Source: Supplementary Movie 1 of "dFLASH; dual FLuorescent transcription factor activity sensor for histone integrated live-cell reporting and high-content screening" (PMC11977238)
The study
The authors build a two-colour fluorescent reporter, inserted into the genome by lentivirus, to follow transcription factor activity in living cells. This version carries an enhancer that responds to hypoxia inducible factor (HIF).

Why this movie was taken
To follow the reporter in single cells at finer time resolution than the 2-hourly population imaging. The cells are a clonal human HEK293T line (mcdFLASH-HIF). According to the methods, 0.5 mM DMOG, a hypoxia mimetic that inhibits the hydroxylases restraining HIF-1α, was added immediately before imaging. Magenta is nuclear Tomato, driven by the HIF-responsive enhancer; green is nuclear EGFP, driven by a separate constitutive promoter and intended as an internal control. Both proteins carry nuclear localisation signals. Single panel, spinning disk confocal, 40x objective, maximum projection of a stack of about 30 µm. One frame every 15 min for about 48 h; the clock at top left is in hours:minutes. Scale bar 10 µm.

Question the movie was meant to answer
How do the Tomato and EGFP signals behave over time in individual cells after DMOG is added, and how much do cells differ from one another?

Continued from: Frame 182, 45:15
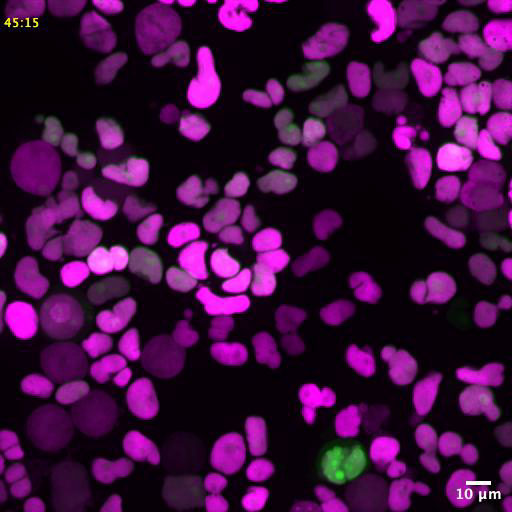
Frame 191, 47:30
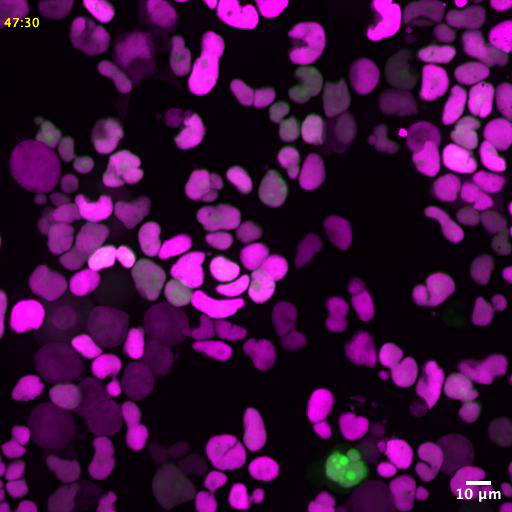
Near 48 h, HIF output is high but still unequal. Most interphase nuclei remain Tomato-dominated, while a few mixed nuclei, including the EGFP-rich upper one, stay Tomato-poor, so time in DMOG has not evened out the response.

Mitosis keeps interrupting the readout. At the upper left, the curved responder dispersed at 44:30 shows a dark chromosome band, splits by 45:45 with blebbing ends, and both daughters are regaining nuclear Tomato. In the left colony, a strong responder disperses at 45:45 and divides by 47:30, and a cell rounded since about 41:45 divides by 46:45. Others stay round: the cell dispersed at 38:00, now more than nine hours in mitosis, and the giant left-edge cell, which has almost no EGFP left although its Tomato has not fallen. The right-colony daughters separated by 43:45 refill their nuclei within about three hours.

Some cells are lost. The cell freed from long arrest breaks into small spheres and speckled debris by 46:15, so its mitotic exit was probably followed by death. The swollen left-colony nucleus that had been the brightest responder disperses its remaining Tomato by 46:30. The fragmented right-colony nucleus becomes a small, dim, round body with one compact Tomato-rich remnant, favouring apoptosis. The EGFP-rich cell stays round and compact but keeps its EGFP, so its fate is open.

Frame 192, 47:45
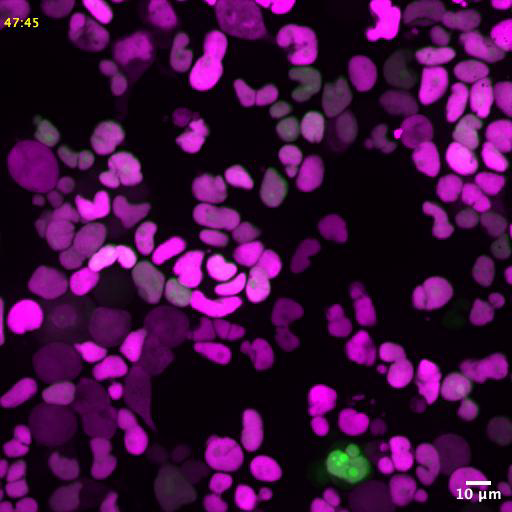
HIF output is unchanged over these 15 minutes; what changes is mitotic state. A strong responder at the top breaks down its nuclear envelope: its bright, lobed nucleus at 47:30 gives way to a dimmer Tomato signal filling a still-tapered cell. Envelope permeabilisation therefore seems to precede full rounding here. Small bright spots remain inside, consistent with nucleolar-bound reporter being released last.

In the left colony, the two daughters of the cell that split by 47:30 respread, and one extends a tapered process while Tomato still fills it, awaiting nuclear import. The giant left-edge cell and the cell dispersed at 38:00 remain undivided, so delays persist.

Interphase nuclei bend and indent while keeping Tomato, probably under cytoskeletal or neighbour forces. The EGFP-rich cell's nuclear bodies rearrange but stay Tomato-poor, and the suspected apoptotic cell keeps its compact remnant, so neither fate is settled. Mixed, Tomato-poor interphase nuclei still sit beside strong responders, so differences between cells last to the end.

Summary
In oxygenated cells, prolyl hydroxylases mark HIF-1α for destruction and FIH blunts its activity. DMOG should inhibit both, letting HIF drive nuclear Tomato. At 00:00 most nuclei were EGFP-dominated, though a few already held Tomato. Tomato rose patchily from about 4 h; nuclei with more Tomato than EGFP signal made up about half by 12 h, nine in ten by 18 h and nearly all by 25 h. Slow cells, such as one central neighbour, began to rise only at about 16 h and were evenly mixed at 22:30. Tomato stayed high to 47:45, as expected if a durable protein accumulates during sustained HIF activity.

Cells kept dividing throughout. Nuclear-envelope breakdown released both reporters, and daughters usually regained nuclear Tomato within one to three hours, so dim rounded cells were not switching HIF off. Mitosis lasted from under an hour to about ten hours, and some left-colony cells were still rounded at the end. Several cells were lost: bright nuclei broke into compact pieces at about 34:00 and 45:00, and one cell fell apart after long arrest.

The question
The movie answers partly. Typical nuclear Tomato rose about eightfold on the display scale, steeply to about 36 h and slowly afterwards, but the brightest nuclei reach the display limit, so a plateau is not established. Cells differed in onset from about 4 h to beyond 16 h, and relative spread in Tomato stayed near 40–50 per cent; Tomato-poor interphase nuclei persisted beside strong responders at 39:15 and 47:45. EGFP was not a constant control. The typical nucleus lost about half, while some nuclei gained, and its relative spread doubled. Rounded mitotic cells lost EGFP within hours yet kept Tomato. Without untreated cells, the movie cannot assign each rise to DMOG. Turnover and migration also prevent following most cells throughout.

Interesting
EGFP often left the nucleus before Tomato and returned first (09:15, 12:00–14:00, 24:15–25:00, 29:45–31:00). Tomato is probably a larger protein that passes more slowly through leaky or newly sealed envelopes. I am fairly confident of the order, less of the cause. Swapping fluorophores or using monomeric red protein would test it.

In four rounded cells EGFP fell severalfold over hours while Tomato changed little or rose. EGFP is probably short-lived, or bleached, and not replaced while mitosis silences transcription, so a Tomato/EGFP ratio would mislead in delayed cells. A translation block and a low-light control would separate turnover from bleaching.

One cell stalled from about 32:15 to 42:30, flattened with several dim nuclear lobes, then broke into debris by 46:15. The delay is well supported, slippage followed by death moderately. Drug, light or existing aneuploidy could cause it; label chromatin and compare vehicle and low-light conditions.

A binucleate cell dividing at about 12:30 left many unequal nuclei whose EGFP more than doubled while Tomato stayed low. It may have a weak HIF response, poor Tomato import or an altered cassette. Its fate is unsettled; HIF-1α staining, genotyping and caspase dyes would help.

